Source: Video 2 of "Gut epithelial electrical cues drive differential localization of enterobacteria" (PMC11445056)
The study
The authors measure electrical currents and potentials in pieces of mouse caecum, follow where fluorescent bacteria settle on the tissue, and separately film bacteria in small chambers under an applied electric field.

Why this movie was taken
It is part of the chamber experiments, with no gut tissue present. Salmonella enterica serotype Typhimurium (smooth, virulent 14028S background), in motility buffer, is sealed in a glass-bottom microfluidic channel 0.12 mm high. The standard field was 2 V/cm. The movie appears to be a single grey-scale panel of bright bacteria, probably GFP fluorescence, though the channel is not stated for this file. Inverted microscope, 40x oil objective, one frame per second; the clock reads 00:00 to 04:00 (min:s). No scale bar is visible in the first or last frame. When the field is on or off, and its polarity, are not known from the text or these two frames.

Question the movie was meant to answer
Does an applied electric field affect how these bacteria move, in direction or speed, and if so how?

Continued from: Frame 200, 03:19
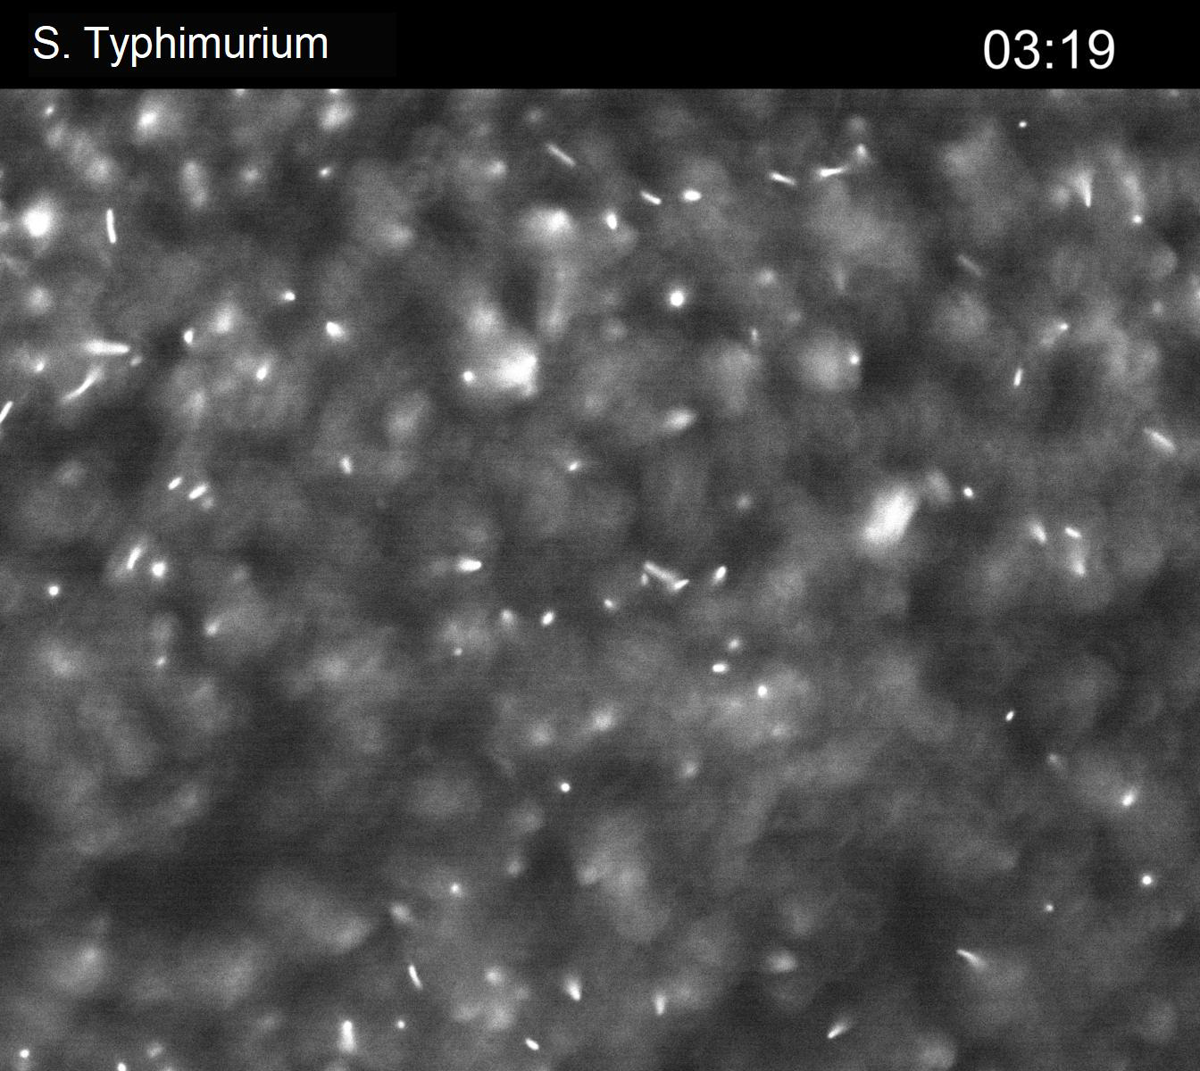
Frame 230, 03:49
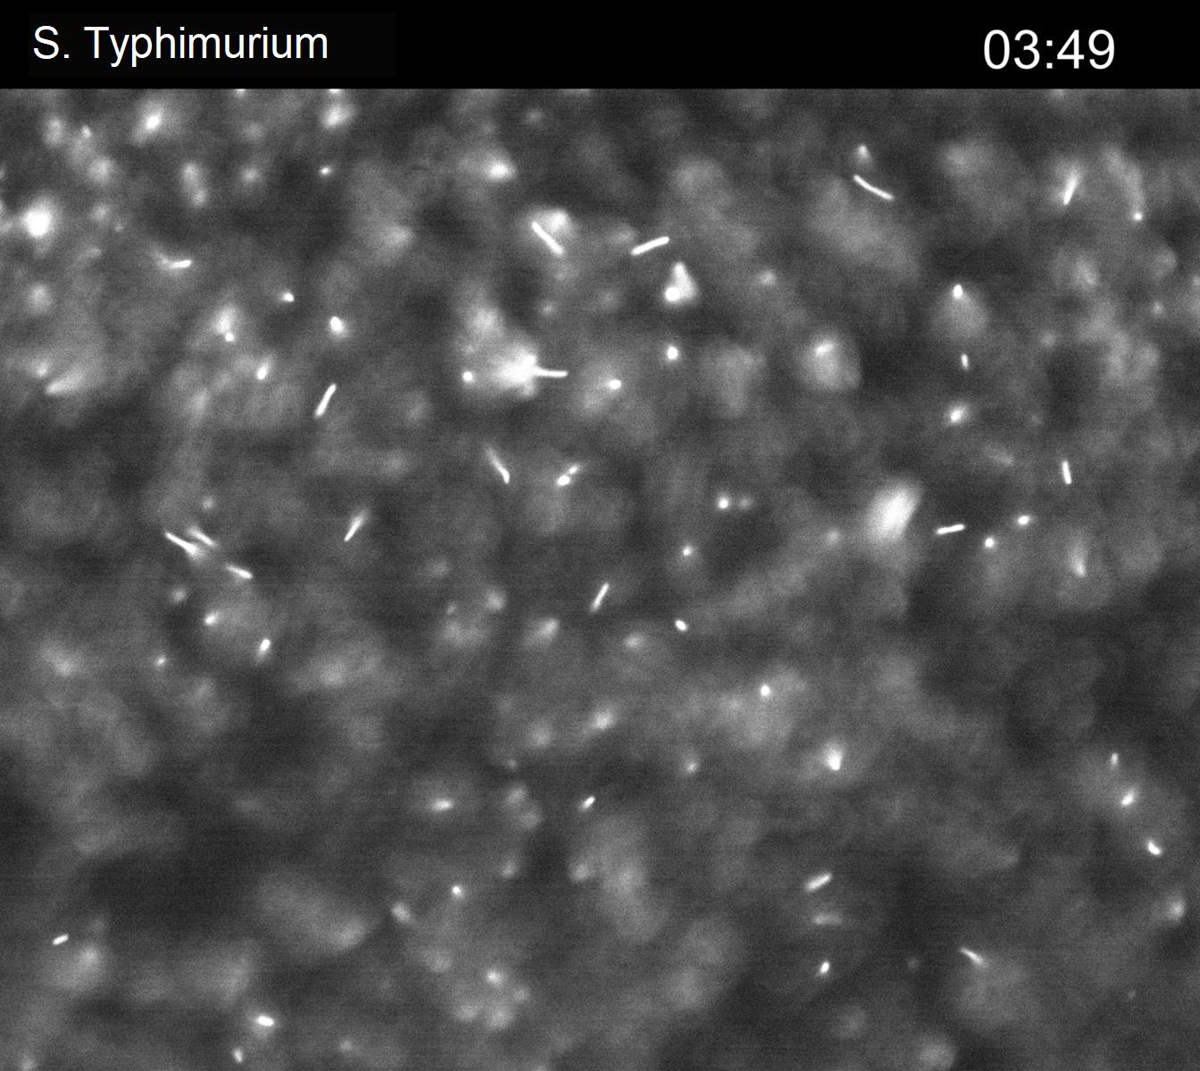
Without the field, *Salmonella* shows no common drift, so the field's removal has lasted and no flow persists. Several rods near the oval clump, and a small group on the former negative side, stay in the same neighbourhood from 03:34 to 03:49 while changing tilt. At the earlier drift speed they would have crossed much of the view. This slow shuffling is about what Brownian motion or weak swimming would give.

Capture may also occur: a rod beside the round body near the top moves only about a third of its length in 15 s, less than free diffusion should allow, while shrinking from a rod to a spot. It is probably held by one pole and tipping end-on.

Other rods are replaced between views at mixed angles, consistent with some active swimming. No crowding or alignment remains.

The hazy part beside the oval clump changes shape and is gone by 03:39, so the broadening I called tether relaxation may partly have been a separate, loosely held cell.

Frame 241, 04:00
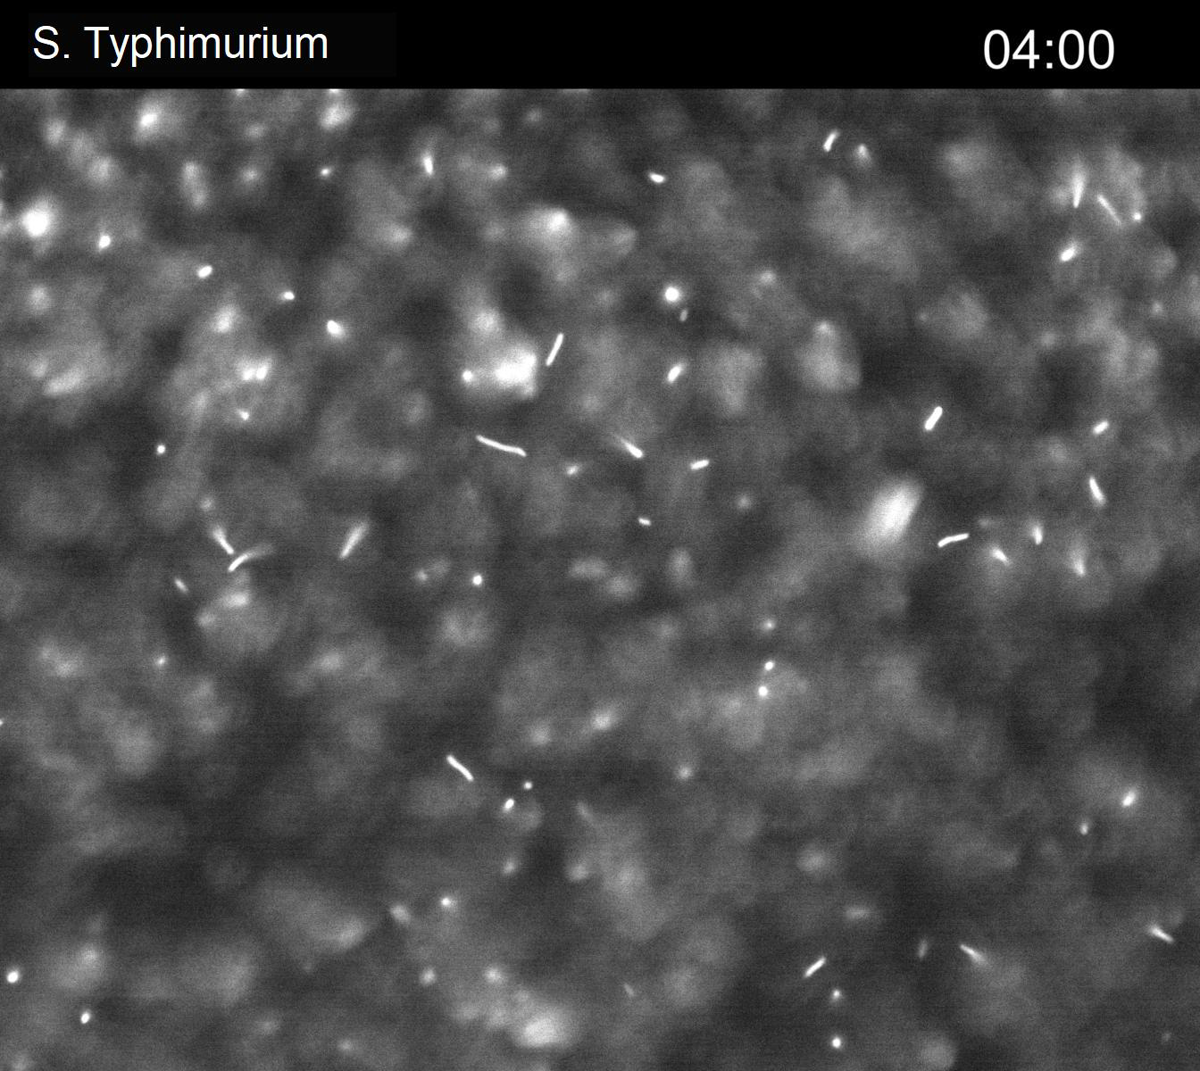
*Salmonella* ends much as it began, with no shared drift or common heading about a minute after the field went off. The cells that can be followed mostly turn more than they travel. A rod leaves the edge of a bright clump on the former positive side by 03:53, then swings through several angles while staying within about a rod length. A longer rod below it pivots from steep to nearly parallel with the former field. Brownian rotation would suffice for both.

The cell beside the round body near the top stays put as a spot until 03:58, then shows as a rod again, displaced about half its length. This supports the one-pole attachment suggested at 03:49.

Some rods still move out of place within seconds, so some swimming probably persists. The field therefore moved this population reversibly, leaving no lasting alignment or accumulation. Electro-osmotic flow could contribute, but in companion films beads creep toward the negative side at only about 0.4 µm per second and *E. coli* travels to the positive side, so the cell's own surface or flagella probably set the response too. Dead or flagella-less *Salmonella* in this same channel would help separate these.

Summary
*Salmonella* forms a mixed population here: free rods that mostly jiggle, a minority that swim several rod lengths per second with their flagella, and cells or clumps held at a channel wall. At 00:00–01:00, without a field, free rods lay at mixed angles and showed no common drift. The field came on at 01:01 and within about a second free rods drifted together toward the negative side; at 01:43–01:56 a compact round body travelled with them, while anchored cells stayed put. The drift halted around 02:00 and reversed as the arrow flipped at 02:01. It then continued toward the new negative side until the field went off at 03:01, when it stopped within about a second. At 04:00 the cells again had mixed headings and were not crowded on either side.

With the field on, rods became partly aligned: about half of the sharp ones lay within 30° of the field axis, against a third without the field. Steep rods nevertheless slid sideways almost as fast as parallel ones, which suggests that cells were carried rather than steered. Positive ions beside negatively charged glass may drag water this way (electro-osmosis), but companion films show that water flow alone is unlikely to explain everything.

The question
The movie answers this partly. It clearly shows that the field sets the direction and speed of net movement: cells drift toward the negative side from 01:01, turn over at 02:00–02:01, drift toward the new negative side until 03:01, and lose the drift at once when the field goes off. They moved about one and a half rod lengths per second throughout, against a fraction of one for the typical cell without the field.

It does not show that the field steers swimming or changes swimming speed. Drift hardly depended on a rod's angle, a round body moved with the rods, and the partial alignment kept the same axis under both polarities. Too few fast swimmers could be followed to test them for a bias.

Companion films narrow the cause. *E. coli* K-12 moves toward the positive side, even when mixed with *Salmonella* moving the other way, and beads creep toward the negative side at only about 0.4 µm per second. Something about the cell, probably surface charge or flagella, therefore helps set the response, perhaps on top of a flow common to all. The beads' own charge is not known to me, so they do not measure the flow cleanly. Dead or flagella-less *Salmonella*, free in suspension in this same channel, are needed.

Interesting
1. The oval clump acts like a flow gauge on a flexible tether. It shifts about half a rod length toward the negative side under each polarity (01:56, 02:49) and lies at an intermediate position at 04:00. Flagella or another surface structure may hold it. The displacement is fairly clear; the tether is a guess. Label flagella, or compare a flagella-less mutant under pump-driven flow.

2. More sharp rods occupy the focal plane at 01:56–02:02 than at 00:00, but fewer at 02:49, although the field is still on. A dense patch may have drifted through, or cells may have changed depth. I am moderately sure of the change, not its cause. Image several depths through repeated field cycles.

3. Some cells are about twice the usual length (01:56, 02:02), and one crossed nearly the whole view by 02:44. They may be undivided cells or end-to-end pairs. The length difference is fairly certain. Stain membranes and DNA, then compare swimming and drift by length.

